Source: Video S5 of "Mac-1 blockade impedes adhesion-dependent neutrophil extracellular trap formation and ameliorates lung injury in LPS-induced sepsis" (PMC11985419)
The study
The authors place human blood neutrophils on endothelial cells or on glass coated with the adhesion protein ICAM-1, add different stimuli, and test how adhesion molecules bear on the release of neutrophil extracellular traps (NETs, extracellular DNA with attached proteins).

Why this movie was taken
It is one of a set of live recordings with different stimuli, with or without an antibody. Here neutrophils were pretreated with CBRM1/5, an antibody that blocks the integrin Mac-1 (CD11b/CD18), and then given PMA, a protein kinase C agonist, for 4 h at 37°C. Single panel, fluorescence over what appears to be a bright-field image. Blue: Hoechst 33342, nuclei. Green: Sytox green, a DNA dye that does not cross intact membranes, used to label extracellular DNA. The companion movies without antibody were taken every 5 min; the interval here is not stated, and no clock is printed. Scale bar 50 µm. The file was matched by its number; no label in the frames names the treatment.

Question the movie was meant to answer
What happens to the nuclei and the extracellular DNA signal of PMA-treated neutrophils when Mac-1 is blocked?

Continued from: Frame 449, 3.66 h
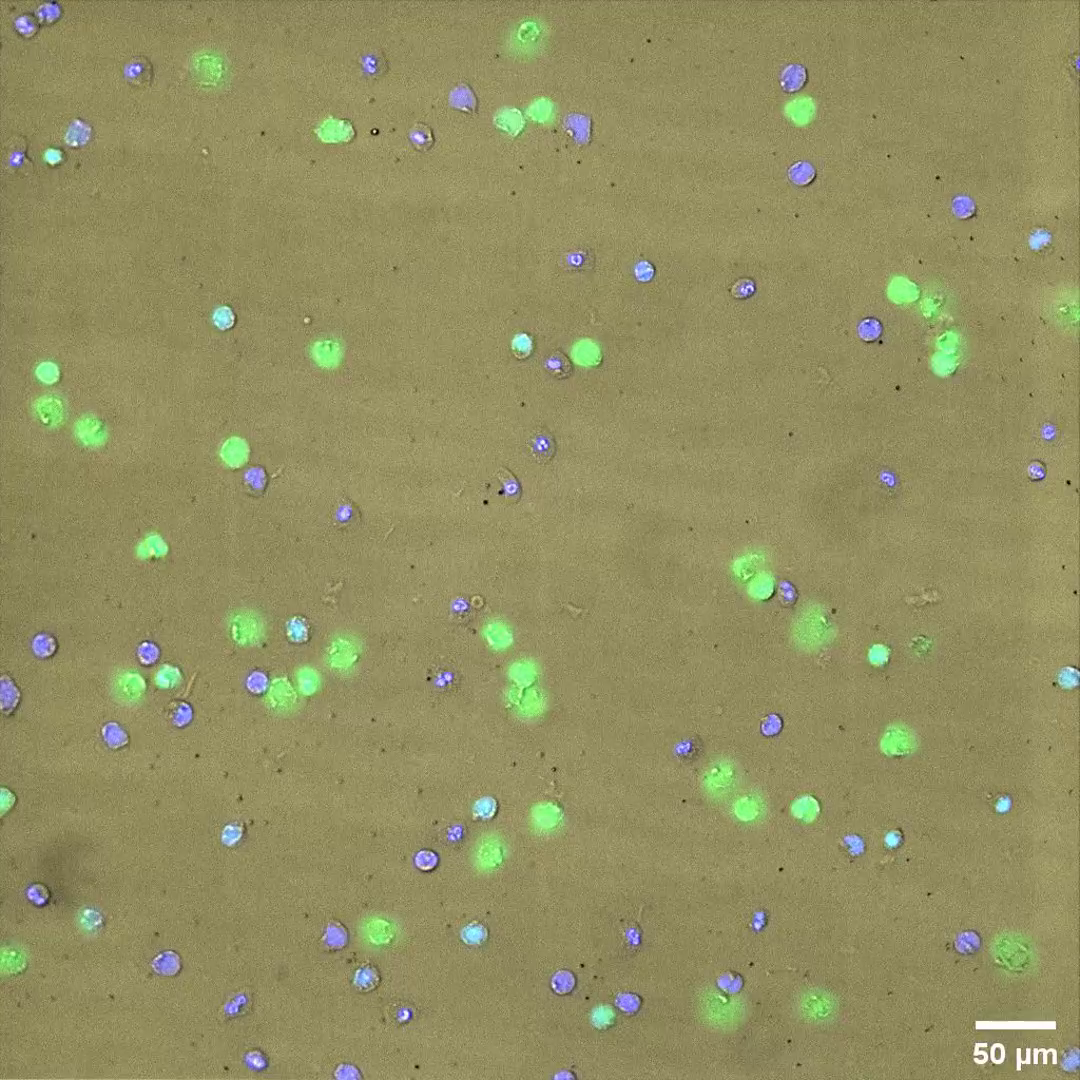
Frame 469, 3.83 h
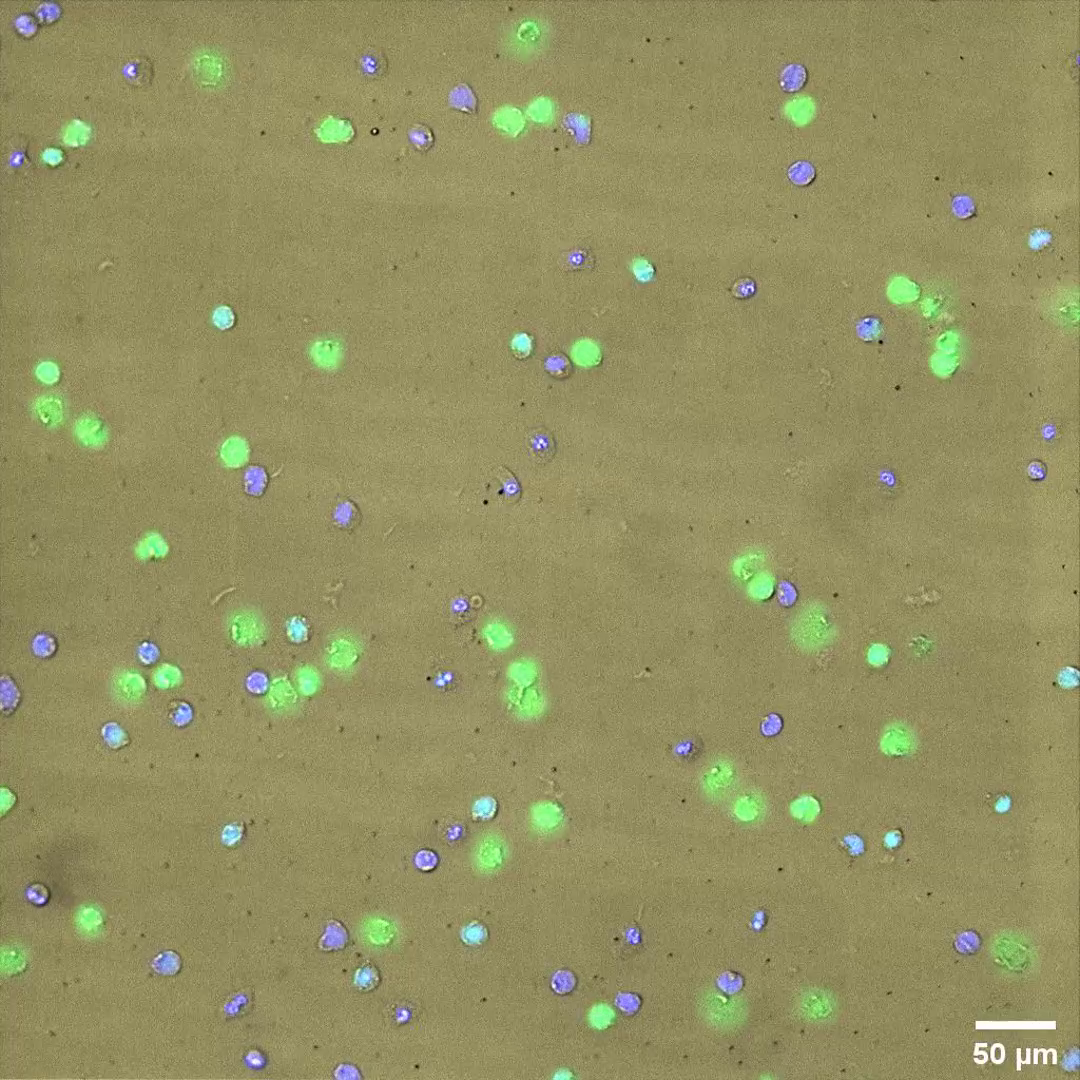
Membrane failure continues at a steady pace: about seven more neutrophils stain clearly in ten minutes, bringing the total to about 64, and several others have begun to leak faintly. Many begin on one side. The upper-left lobeless cell stains partly, then fully about five minutes later, ending ragged at just under 20 µm. The broad angular upper-central cell, the disc left of the right-hand chain and an angular lower-left cell are still only partly stained, as expected if dye enters through a local breach.

The lower-left leak noted before progresses in one recorded step to a bright mass about 20 µm across, again linking local breach to modest DNA spread. A weak leaker near the lower edge also brightens with little widening, so such cells can stall and then advance.

Recruitment has not ended. A spread neutrophil left of centre loses its lobes in one recorded step, and the long-lobed nucleus beside the right-hand trio fills its cell as an oval mass. Late under CBRM1/5, PMA is still feeding the pathway; any reduction in extent needs the control.

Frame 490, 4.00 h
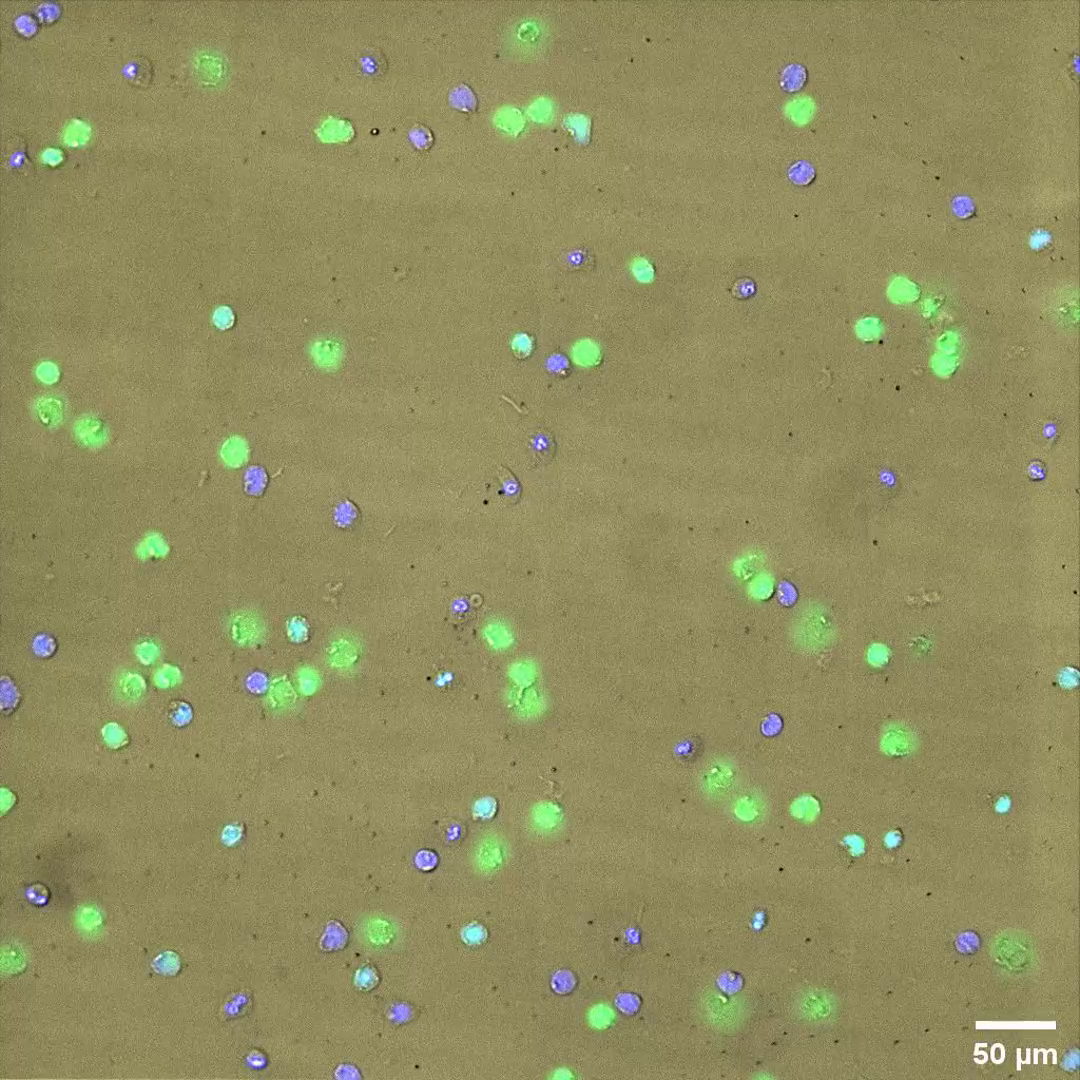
At four hours the neutrophils are still losing membrane integrity, though this interval mostly finishes leaks that had already begun. The partly stained disc beside the right-hand chain lights up in one recorded step, and the angular lower-left leaker goes fully Sytox-positive more gradually. Both stay under 20 µm wide, so dye is reaching chromatin that mostly stays in place.

About eight cells that were faint or partly stained become clearly positive, bringing the total to roughly 70 of about 115, some 60% of the field. A disc in the lower-left group fills within one step, while a cell near the lower edge that has been lobeless since about two hours has only just begun to stain on one side. Two others, one left of centre and a small one at the lower right, stain while their DNA is still in compact lobes. They probably died by another route, such as late apoptosis or necrosis, so Sytox uptake alone overcounts NETs.

One lower-edge nucleus still loses its lobes and broadens, but lobed cells are now a minority. Mac-1 blockade has not prevented PMA-driven decondensation and rupture; whether it reduced or delayed them needs the control.

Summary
Neutrophils make NETs by loosening their chromatin, losing the nuclear envelope and finally rupturing. From other work, PMA drives this through protein kinase C and oxidants. Here the CBRM1/5-treated cells stayed largely anchored for over an hour, with lobed nuclei. Nuclear movement peaked at 20-30 minutes, near 1 µm per five-minute step, while some margins spread and a few cells crept; it then fell to about 0.3 µm. At about 1.4 h one neutrophil filled with dispersed chromatin. By 1.7 h it had burst into a Sytox-positive cloud about 30 µm across, while another cell became permeable but stayed compact.

More nuclei then lost their lobes, at different times. Many of these cells rounded up after decondensing, though some ruptured while still angular. Clearly Sytox-positive cells numbered about 19 at 2.8 h, 33 at 3.0 h, 49 at 3.5 h and 70 at 4 h, roughly 60% of the field, rising steadily without a plateau. Entry was often one-sided, suggesting local breaches. Most released DNA stayed close to its cell, and a minority of nuclei were still lobed at the end.

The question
The movie answers the descriptive question clearly: with CBRM1/5 present, PMA-treated nuclei still lose their lobes and decondense, many cells become Sytox-positive, and some release spread DNA. The 0.90 h frame shows the lag, 2.04 h the first NET with DNA-filled cells that exclude dye, and 3.03 and 4.00 h the rising toll. Sytox-positive counts exceed NET counts, because many positive cells stay compact and a few keep lobes.

Whether Mac-1 contributes is only partly answered. In the companion PMA movie without antibody, 10%, 30% and 50% of cells were positive at about 2.0, 2.75 and 3.25 h, against about 2.5, 3.2 and 3.75 h here, and about 67% against 60% at 4 h. At 4 h, 77% of separate Sytox footprints there exceeded 22 µm, against 48% here. Without a stimulus, only about 3 of some 240 cells were positive. This suggests a delay of roughly half an hour and more compact DNA, not a block. However, it is one field each, the cells were denser here (about 115 against 67), and later rupture leaves less time to spread, so no effect of Mac-1 is established. A weak effect would fit other work in which PMA-induced NETs did not need adhesion (PMC6781793). The movie also cannot confirm that the antibody blocked Mac-1 fully.

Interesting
1. The wait between decondensation and rupture varies widely. One cell took about ten minutes from lobes to Sytox, whereas a lower-edge cell, lobeless by 2.04 h, stayed angular and excluded dye at 3.03 h, rounded up only late and was partly stained at 4.00 h. In other work small neutrophils rupture sooner, as expected if chromatin swelling breaks the membrane (PMC6138659); a separate trigger is also possible. I am confident of the variation, not its cause. Tracking cell volume and single-cell membrane and actin reporters, with and without gasdermin D inhibition, would test it.

2. The first NET shrinks and dims, from about 850 µm² at 2.1 h to under 470 µm² by 2.8 h, and early NETs in the PMA movie without antibody dim too. This is therefore probably not specific to Mac-1 blockade. Bleaching of thin DNA, nuclease digestion, dispersal or loss of focus could explain it; the steady brightness of compact cells does not exclude bleaching, because they sit at the display ceiling. Nuclease inhibition, z-stacks and less frequent illumination would separate these.

3. A few nuclei take up Sytox while still lobed, such as the small one left of centre at 4.00 h, and a few small cells on the right, first leaking at about 3.2 h, stain while their DNA is still only about 10 µm wide. This suggests death outside the usual NET pathway. I am fairly sure that the lobed ones did not decondense first, less so for the others. Annexin V, caspase and citrullinated-histone staining could identify the route.

